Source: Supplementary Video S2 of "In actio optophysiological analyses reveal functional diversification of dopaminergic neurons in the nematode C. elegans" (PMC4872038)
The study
The authors built a microscope that keeps a freely moving C. elegans centred, to image calcium in, or light-stimulate, individual dopaminergic neuron pairs. They study these neurons and the worm's locomotion as it enters a patch of food bacteria.

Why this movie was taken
It illustrates the off-line image analysis for calcium imaging. In this setup young adult worms express GCaMP6f (green, calcium sensor) and mCherry (red, marks cell body position) in dopaminergic neurons (dat-1 promoter). A motorized stage follows the worm; software using optical flow then tracks several fluorescent cell bodies. Each spot probably sums a left and right neuron. One dark panel shows bright spots, with coloured outlines that are probably software marks, not dyes. The caption does not give the channel, the colour code, which neuron is which, the genotype, feeding state or whether food is entered. Calcium images were taken every 100 ms (32.6 ms exposure, 20x objective); playback speed and scale are not given. A faint number at upper left is not explained.

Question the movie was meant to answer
Can the software follow each fluorescent cell body separately, without losing or swapping them, as the worm moves?

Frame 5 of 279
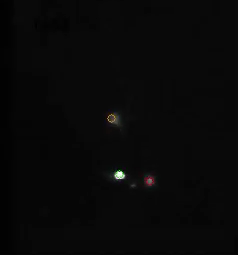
The worm's dopaminergic neurons sense mechanical contact, including the texture of a bacterial lawn, through ciliated endings in the cuticle, and they release dopamine that slows locomotion on food. Hermaphrodites have eight: the CEPD, CEPV and ADE pairs in the head and the PDE pair in the posterior body. In other work, bacterial contact depolarises these cells and Ca2+ enters; GCaMP6f brightens as it binds Ca2+, whereas mCherry marks the somata regardless of activity. This recording tests whether each soma can be followed separately while the head swings, since a swapped identity would look like a false calcium change.

Three somata are separated and outlined now: two lie close together and a third sits apart. That spacing fits the two CEP pairs near the nerve ring with ADE farther back, but this is my guess, and each spot probably merges left and right cells. One of the close pair is far brighter than its neighbour, and the isolated soma is faint, with its outline displaced to one side of the glow. An unoutlined speck between the close pair may be a neurite. With the channel unstated, these differences could reflect expression, focus depth or Ca2+, so one frame cannot show which neuron is active.

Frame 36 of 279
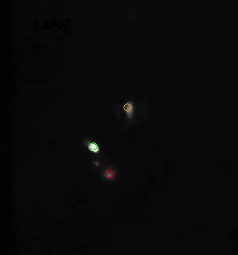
The worm's head is turning, carrying the three somata round together by about 50 degrees. C. elegans bends dorsoventrally by contracting body-wall muscle on one side, so this probably reflects a head swing or the head following a curve in its path; stage motion makes forward progress unreadable. The turn starts quickly, nearly pauses, then resumes. The close pair keeps its spacing while its distance to the isolated soma shrinks by just under a tenth, as slight bending or tilt of the tissue between them could do.

The isolated soma's core brightens gradually by about 40 percent, while the dimmer close soma broadens and its core fades late in the turn by about a quarter. Opposite changes on the two sides fit the head tilting through the focal plane, though Ca2+ rising in one cell and falling in another cannot be excluded. The speck between the close pair also swings round at a fixed distance from the brighter soma, so it belongs to the worm; a neurite remains plausible.

Each soma keeps its outline with no swap, although the isolated cell's outline still sits off-centre on its elongated glow, which could bias its intensity reading.

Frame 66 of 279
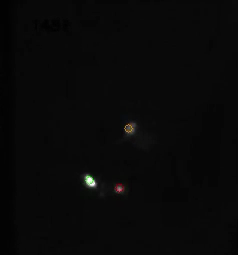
The head reverses its swing and changes shape, probably as contraction shifts between dorsal and ventral muscles. The axis from the isolated soma to the close pair swings about 30 degrees, then returns by about as much. The close pair's own turn also reverses, but it ends rotated some 40 degrees relative to that axis. The bright soma is now about a quarter farther from the isolated one and the dimmer soma about a tenth nearer, with their mutual spacing almost unchanged. This fits tissue lengthening on one side and shortening on the other, with the close pair perhaps CEPD and CEPV; some roll could contribute.

The dimmer soma brightens abruptly just after the reversal, but the rise does not last. Its core becomes compact and stays slightly brighter than before, whereas its total glow falls back and ends a little lower. Sharpening without a lasting gain in light fits movement into focus better than a sustained Ca2+ rise, although the brief peak could include Ca2+ entry. The brightest soma's glow meanwhile grows by about a quarter, with the same ambiguity. All three identities hold through the deformation, although the isolated cell's outline remains off-centre.

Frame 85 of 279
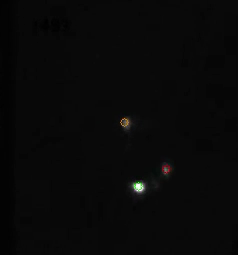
The head keeps swinging in the sense it took after its reversal, but now it turns almost as a rigid unit. The axis from the isolated soma to the close pair rotates about 50 degrees and the pair itself about 45 degrees in the same sense, while all three spacings change by less than a tenth. The bend is therefore probably behind these cells, in the neck or further back, and the shape the head took earlier persists. The turn comes in two quick bursts around a near pause. If the faint counter numbers camera frames, it lasts about a second, so this is one stretch of a longer undulation.

A faint process leaves the isolated soma toward the close pair and turns with the head. It is probably a neurite running toward the nerve ring, modestly supporting ADE for this cell.

The dimmer soma flickers brighter midway and falls back, and the isolated soma's glow declines gradually by under a fifth; neither shows a lasting rise. The brightest soma's core sits near the top of the display range, so a Ca2+ rise there could be hidden. All three outlines keep their cells, though the isolated one remains off-centre.

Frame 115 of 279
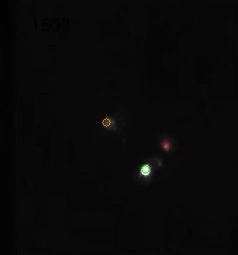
The head carries the same swing toward its limit, and the tissue around the somata now bends a little as it turns. The axis from the isolated soma to the close pair rotates by nearly 30 degrees, while the pair rotates only about 17 degrees overall in the same sense and turns back by about 5 degrees near the end. Part of the bend therefore probably lies among these cells, and the undulation seems close to reversing. After a slow start the turn speeds up, slips back slightly, then resumes. During that check the dimmer soma moves more than a tenth closer to both other cells, then springs back. Brief muscle compression on its side could do this, as could roll of the head.

The speck between the close pair becomes more distinct and keeps its place, consistent with a neurite coming into focus, though Ca2+ cannot be excluded. The dimmer soma shows no lasting change, but the isolated soma's glow declines by about a fifth, which bleaching, depth or Ca2+ could cause.

No identities swap. The isolated cell's outline, however, now lies mostly beside its glow, so a Ca2+ reading from it could be falsely low even though the cell is not lost.

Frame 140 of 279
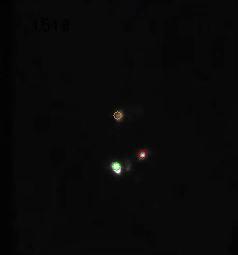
The head's swing reverses, and the tissue carrying the three somata deforms more than in the last two intervals. The axis from the isolated soma to the close pair turns back by about 40 degrees while the pair turns back by only about 20, so control has probably passed to the muscles on the other side of the body. The dimmer soma ends about a quarter nearer the isolated cell, whereas the other two spacings shrink by a little over a tenth. Muscle contraction on the dimmer soma's side probably bends the head there, but because every spacing shrinks, tilt or roll probably adds foreshortening. The return starts briskly, slips back slightly midway, then finishes fastest.

The dimmer soma brightens early and stays brighter, ending compact and sharp with its total glow up by about a third. The isolated soma's core also sharpens later, with a smaller gain in total light. A selective Ca2+ rise in the dimmer cell would look much like this, but the later sharpening of a second cell suggests that tilt into focus contributes; mCherry is needed to decide.

No identities swap. The isolated cell's outline has largely recentred, so its earlier offset was recoverable, but the brightest soma now spills beyond one side of its own outline.

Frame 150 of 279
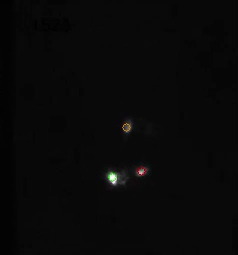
The head turns a little further, and the three somata now ride on it almost rigidly. The axis from the isolated soma to the close pair and the pair itself both rotate about 14 degrees in the same sense, while every spacing stays within a few percent. The bend made earlier is therefore held, and the muscle contraction driving this turn probably lies outside this group of cells. The turn starts slowly, is fastest midway and has nearly stopped by the end.

The speck beside the brightest soma spreads into a larger, patchy glow. Several neurites near the nerve ring, or an out-of-focus partner soma, would fit this better than the single neurite I suggested. A very faint haze beside the isolated soma also turns with the head, so it is probably worm tissue.

The dimmer soma loses its compact look and broadens, with no lasting brightness step, which favours focus or tilt over Ca2+. No identities swap, although glow still spills past the outlines.

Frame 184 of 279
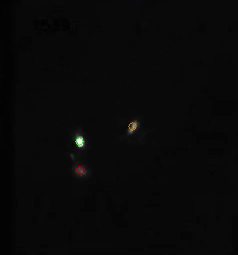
The head continues its swing in the same sense and makes its largest turn so far, while the local bend around the somata reverses. The close pair rotates about 100 degrees, while the axis from the isolated soma rotates only about 60. The dimmer soma ends nearly half as far again from the isolated cell, with the other two spacings changing by about 5 percent or less. Relaxation and stretching on the dimmer soma's side, perhaps as muscles opposite contract, would undo the earlier compression, although roll could add to it. Most of the reshaping comes early, within about half a second if the counter numbers camera frames; the later turn is more nearly rigid.

The dimmer soma fades and broadens during this reshaping and stays faint, and the brightest soma's glow shrinks by about a third over the whole turn. Broadening of the dimmer cell favours movement out of focus, although falling Ca2+ in both remains possible. The patchy glow shrinks back to a speck between the pair, suggesting that tilt had exposed other neurites or a partner soma.

No identities swap despite this strong deformation, so the dimming is not a tracking exchange between the outlined cells.

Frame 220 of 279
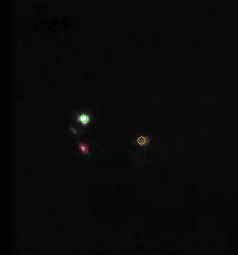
The head swings one way and then back, and it bends again toward the dimmer soma's side. The axis from the isolated soma to the close pair first turns about 55 degrees further and the pair about 35, which is the limit of the long swing. On the return, the pair comes back almost fully but the axis by only about 20. The dimmer soma ends roughly 13 percent nearer the isolated cell and the bright soma about 15 percent farther, with the pair's spacing almost unchanged. Contraction on the dimmer side with stretch opposite fits this better than simple foreshortening.

The dimmer soma brightens gradually from mid-swing and becomes compact, as it did when its side shortened earlier. That recurrence suggests bending repeatedly moves it into focus; Ca2+ linked to bending is possible, but needs the mCherry comparison. The brightest soma's glow also widens on the return. Meanwhile the isolated soma loses its elongated glow and the neighbouring haze strengthens, also suggesting tilt.

All identities hold through the reversal, though the isolated outline is slightly off-centre again.

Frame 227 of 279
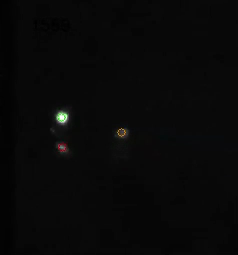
The head almost stops turning and slightly relaxes its bend toward the dimmer soma's side. The axis from the isolated soma to the close pair rotates only about 7 degrees, nearly all of it early, while the pair ends within a couple of degrees of where it began. The dimmer soma moves a few percent farther from the isolated cell. The muscles are therefore probably between strong swings. The three somata also travel together, but stage correction and the worm's own movement cannot be separated.

The dimmer soma loses its bright, compact centre during that small early turn, while its total glow barely changes. The speck between the pair and the haze beside the isolated soma become less distinct over the same interval, whereas the brightest soma's glow widens and gains about a fifth. Blurring of several structures together makes tilt or focus more likely than a Ca2+ fall in the dimmer neuron, but the brightest cell's gain could include Ca2+ and needs mCherry to judge.

No identities swap, and the isolated cell's outline sits fairly well on its glow.

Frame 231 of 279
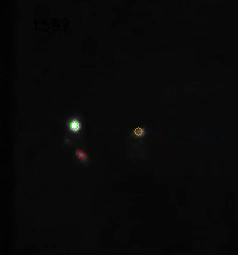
The head begins to turn again after its near stop, and it carries the three somata round as almost a rigid group. The pair rotates about 12 degrees and the axis from the isolated soma about 8 in the same sense. The pair's spacing is nearly unchanged and the bright soma ends only about 4 percent farther from the isolated one. The driving muscles therefore probably act mostly outside this region, perhaps in the neck. Repeated images leave only two real steps, the second slightly larger, so acceleration is only suggested. The whole group also shifts by about half the pair's spacing, which worm movement or stage correction could cause.

The dimmer soma stays weak and stretches into a faint tail away from its partner, while the speck between them fades. No soma shows a clear Ca2+-like step, and this shared weakening again favours tilt or focus.

All three outlines follow their cells without a swap, but the dimmer soma's tail lies partly outside its outline.

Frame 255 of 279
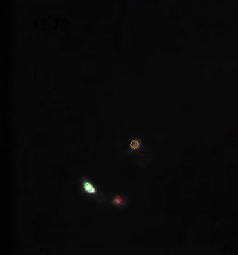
The head makes another large swing, continuing the sense of the turn in the last note, and the tissue around the somata again moves almost rigidly. The axis from the isolated soma to the close pair rotates about 50 degrees and the pair about 53, while all three spacings change by roughly 6 percent or less. The bending muscles therefore probably act mainly behind these cells, as in the earlier rigid swing. This is the sense the head took after its last full reversal, so the near stop was a pause within one swing.

The brightest soma keeps a small lobe on one side and is drawn out in the last step, which is also a large one. Blur during the fast movement could do this, as could its left and right partners separating slightly as the head rolls. The dimmer soma regains a rounder shape, and the speck between them smears out only at the end. The isolated soma brightens briefly and falls back. No soma shows a lasting Ca2+-like step, although the brightest soma's core is too near the display limit to exclude one.

All identities survive the swing, although the brightest soma's lobe and part of the isolated cell's glow lie outside their outlines.

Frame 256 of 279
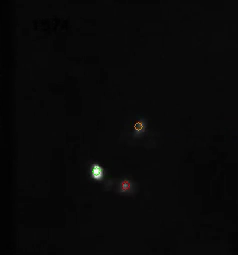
The head's large swing pauses, at least for this step, while the three somata shift together by about half the pair's spacing. The pair's orientation changes by only about 2 degrees and the axis from the isolated soma by about 5 in the opposite sense, with all spacings within roughly 5 percent. The bending muscles therefore add little net turn here; crawling or stage correction could carry the group.

The brightest soma loses its side lobe and becomes a more compact oval, while the smeared speck between the pair gathers into a faint patch. The dimmer soma's glow spreads into a wide halo, raising its total by about half, but its core barely brightens, and the isolated soma's core dims by roughly a quarter. Light moving from core to halo in two cells fits a small focus shift better than Ca2+ entry, although the dimmer cell's gain is too large to dismiss. The brightest soma's earlier lobe could have been motion blur, but softening in this image could equally hide a real one.

No identities swap despite the jump, but glow from the brightest and isolated somata still extends beyond their outlines.

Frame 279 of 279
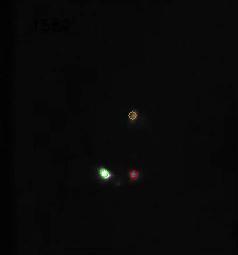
The head makes a brief counter-turn of about 5 degrees, then resumes its long swing, fastest midway and slowing at the end. If the counter numbers camera frames, this takes about 1.1 s. The pair ends rotated about 24 degrees and the axis from the isolated soma about 15 in the same sense, while the pair's spacing shrinks by nearly a tenth and the other distances change by about 5 percent or less. Muscles behind these cells probably drive most of the turn, with slight local bending or roll.

The brightest soma's lobe returns early, on the side of the speck, and persists as movement slows. This weakens the motion-blur explanation and favours an offset left or right partner or the base of a neurite. The dimmer soma first brightens, keeping its halo, and then falls to about half that total within roughly half a second before partly recovering. The isolated soma brightens and fades over the same interval, so a shared focus shift is likely, although brief Ca2+ transients would look similar.

No identities swap in this last swing or in the earlier ones examined. The lobe still partly escapes its outline, so reliable tracking does not by itself guarantee an unbiased calcium reading.

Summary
In other work, C. elegans dopaminergic neurons sense bacterial texture through ciliated endings, Ca2+ entry reports their activation, and dopamine slows the worm on food. Three fluorescent somata, perhaps CEPD, CEPV and ADE, ride on the moving head throughout. Another movie of this study, with bright field, shows the same pattern in a head: two bright somata toward the nose and a dimmer one behind. If the counter numbers camera frames, taken every 100 ms, the clip lasts about 13 s.

The head makes one slow oscillation rather than many separate swings, probably driven by alternating dorsal and ventral muscle contraction. It reverses near frames 43, 112 and 205, and the close pair turns by about 125, 180 and 120 degrees in the three swings that follow. Pauses and small slips interrupt each swing. One full cycle takes about 8 s, or 0.13 Hz, close to the slower of two modes of wild-type crawling on agar, 0.17 and 0.47 Hz [PMC7986531]. The turn is nearly rigid around frames 85 and 255, probably with the bend behind these cells. By frame 140 the tissue shortens on the dimmer soma's side, and it lengthens again abruptly soon after frame 158.

The dimmer soma brightens and fades several times, the brightest soma's glow widens and shrinks, and the isolated soma's glow declines by about 40 percent over the clip. Focus, tilt, bleaching and Ca2+ cannot be separated. Neither food entry nor slowing can be read here; the slow rhythm alone does not show that food is present.

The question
The movie answers clearly for the three outlined spots: I saw no loss or swap. The three outlines keep the same rotational order in every frame, and the brightest soma stays under the same outline throughout. Frames 66 and 184 are strong tests because the tissue also deforms; frame 256 adds a jump of the whole group.

The answer is only partial for each neuron, since left and right partners are probably merged, an exchange between partners would be invisible, and some fainter structures have no outline. Good tracking also does not ensure good calcium readings: the isolated outline sits off-centre in frames 5 and 115, glow escapes the brightest soma's outline in 279, and that soma's core is near the top of the display range in this video.

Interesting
1. The isolated cell's distances to the bright and dimmer somata often change in opposite directions (frames 5, 85, 184, 231), while the pair's spacing stays fairly constant. The somata may therefore report local head bending. In the study's bright-field movie the bright soma on the inside of the head bend usually lies nearer the posterior dim one, which supports this. I am moderately confident, since all distances shrink near frame 140, where roll probably contributes. Imaging the body outline together with depth would test it.

2. The brightest soma's glow tracks this bending more closely than the dimmer soma's does. It is about half as large again when the dimmer soma's side is short (near frames 75, 148 and 227) as when it is long (near frames 18 and 205; correlation about 0.7). The dimmer soma also brightens near frames 50, 75, 133, 214 and 262, but its total light hardly follows the bend, and its core brightens mostly as it becomes compact, as focus would do. Bend-linked Ca2+ entry is possible, but confidence is low with barely two bending cycles. The GCaMP6f/mCherry ratio, a calcium-insensitive GFP control and mutants lacking TRP-4, a mechanosensory channel of these neurons [PMC4281349], would discriminate.

3. The brightest soma stays brightest throughout and shows a side lobe in frames 255 and 279. Higher expression, higher resting Ca2+ or an offset partner could explain this. The difference is clear, its cause unknown. Confocal stacks of both channels in immobilised worms, with cell identification, would resolve it.

